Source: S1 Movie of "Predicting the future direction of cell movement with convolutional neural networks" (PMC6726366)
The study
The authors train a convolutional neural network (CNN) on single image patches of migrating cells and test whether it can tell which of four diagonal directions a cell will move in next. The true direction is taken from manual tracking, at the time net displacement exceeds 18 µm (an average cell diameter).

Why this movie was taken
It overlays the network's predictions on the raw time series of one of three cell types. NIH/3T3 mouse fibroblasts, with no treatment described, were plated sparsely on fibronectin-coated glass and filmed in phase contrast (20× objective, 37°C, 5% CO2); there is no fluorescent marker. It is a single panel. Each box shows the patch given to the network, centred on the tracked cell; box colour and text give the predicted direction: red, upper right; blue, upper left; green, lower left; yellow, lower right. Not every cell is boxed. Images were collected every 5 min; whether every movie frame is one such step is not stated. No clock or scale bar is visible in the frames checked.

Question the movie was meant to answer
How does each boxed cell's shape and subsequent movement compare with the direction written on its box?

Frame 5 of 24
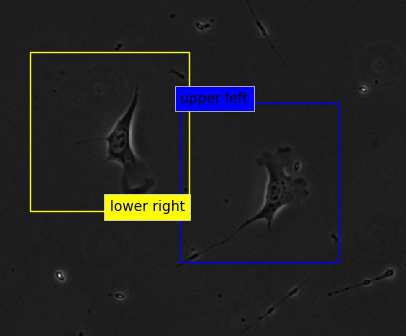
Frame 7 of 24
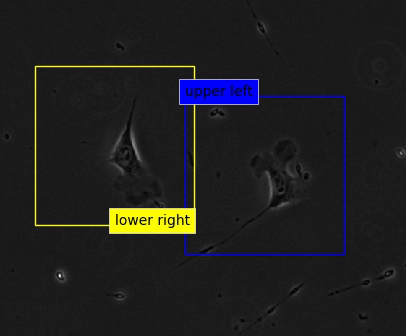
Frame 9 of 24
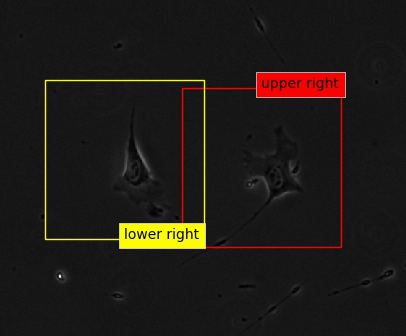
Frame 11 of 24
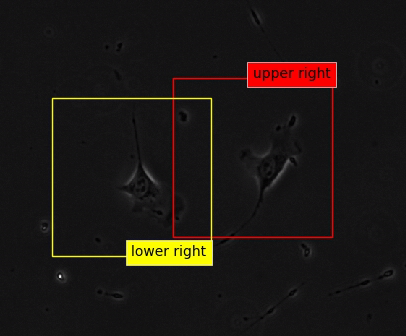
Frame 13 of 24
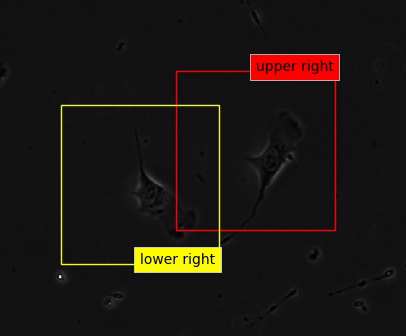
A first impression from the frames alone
The label episode resembles the body's turn shifted about three frames earlier. Seen: the label reads 'upper left' for four frames (5-8). During these the body goes right once, then barely moves sideways. After the label returns to 'upper right', the body drifts left for three steps (8-11), stops sideways at 11-12 and resumes rightward at 12-13. Both onset (label 5, leftward steps from 8) and end (label 9, rightward steps from 12) lead the body by about three frames. This refines the notes, which treated the two changes as separate mismatches. Inference: protrusions are redistributed first, and the body turns only once older adhesions yield. Caveat: the network was trained on direction after about one cell diameter, so some lead is expected. This is one excursion in one cell.

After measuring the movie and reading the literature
Direction label flips early, as trained to
In the one fibroblast of this movie that turned, a network's "upper left" label came about three frames before the body drifted left; much of that head start is expected from a network trained to name where a cell will be a cell-diameter later, and the cell's front also swung left first.

A fibroblast crawling up and to the right grows a lobe on its upper left, drifts left briefly, then resumes its course. The first reader noticed that the network's label switches to "upper left" and back about three frames before the body does.

The timing is right for this one event. The label is upper left in frames 5-8; the box moves left in steps 8-11, pauses at 11-12 and goes right at 12-13. Fixed debris rules out stage drift. An independent nucleus track shows the same excursion, with edges shifted by one frame (r=0.93). Label and x step correlate best at lags two to three (r=0.76), but 4 of 24 circular shifts do as well.

The decisive tests could not be run: the network is not available, so lamellae could not be masked, and nothing marks adhesions. What could be tested is the label's definition. The network was trained to name the direction of displacement once a cell has gone 18 um (Fig 3). That rule, applied to the box path, gives upper left at frames 5-9 or 6-10, depending on pixel scale, and agrees with the shown label in 19 of 20 or 19 of 22 frames; an unchanging label would score 15 and 17. Rule-made labels, which know nothing of shape, lead velocity by one to two frames. The forecast horizon therefore explains most of the lead in this cell. One to two frames at the end of the episode are not explained, about the size of the tracking uncertainty.

The biological half is partly upheld. The left share of the dark front rises from 0 in frames 1-3 to about 0.4 in 5-7 and 0.65 in 8, then falls to 0.02 at 10; front offset leads body step by two frames (r=0.80). The front moves before the body, in this one turn. That the network reads this is inference; that old adhesions must yield is untested.

Labels also lead velocity in one U373 and one RPE1 cell, by about seven frames. There the rule gives nearly the same lead (6 and 7) at one threshold but only 1 and 2 at the other, so these cells do not settle the cause, and three cells cannot show scaling. U373 labels also flip without much turning.

The paper states the rule and the protrusion-first view but plots no lag. The nearest other paper opened concerns competing protrusions on networks (PMC12757058). What is new is a lag for one turn of one cell, largely expected by construction.

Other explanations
1) Extra delay beyond the rule (about 8%): for, 1-2 frames left at the end of this episode and 5-6 frames left in U373 and RPE1 at one threshold; against, rule and label nearly coincide at the other threshold, and edge timing is only good to one frame. 2) Chance misprediction followed by a turn (about 7%): for, one event, 4/24 shifts match the lag correlation, U373 labels also flip with little or no turn (frames 8-10, 23-28) and fit the rule in only 37/46 to 47/51 frames; against, the front does swing left in exactly frames 4-9. 3) Memorised training frames: cannot be excluded; paper gives a patch-wise split and I found no statement that cells were kept apart. This would still be the annotation rule at work. 4) Stage drift: excluded; overlay delay: not supported, box and nucleus steps coincide within a frame. 5) Debris touching the cell in frames 6-9 may bias the front mask or the network, chiefly at 8; a left lobe is visible by eye from 5-6.

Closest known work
PMC6726366 (source, opened): same forecast horizon built into the label and same protrusion-first account; it does not measure a lag within a turn. PMC12757058 (opened, passages): competing protrusions select a new direction in macrophages and endothelial cells on hexagonal networks; different cells and geometry, no classifier. PMC7153896 (abstract only): delayed repolarisation on microlanes. Welf et al. 2012 on fibroblast reorientation is from memory only; not found by search, and a guessed id was not in the collection. Left as new: only the lag number for one turn of one cell.

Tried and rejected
First nucleus match was centred on the box, which is off the nucleus; repeated on the nucleus. First front mask included halo and was measured from the box centre; not used. One box-fitting run returned nothing. Lead equal to threshold time in each cell: not borne out; peak lags 3, 7, 7 frames against median threshold times 3-4 (3T3), 13-19 (U373), 7-11 (RPE1). RPE1 agreement falls from 31/31 and 35/35 at 12 and 10 px to 33/36-33/41 at 8-4 px, and at 5.6 px 6 of 44 shifts agree as well.

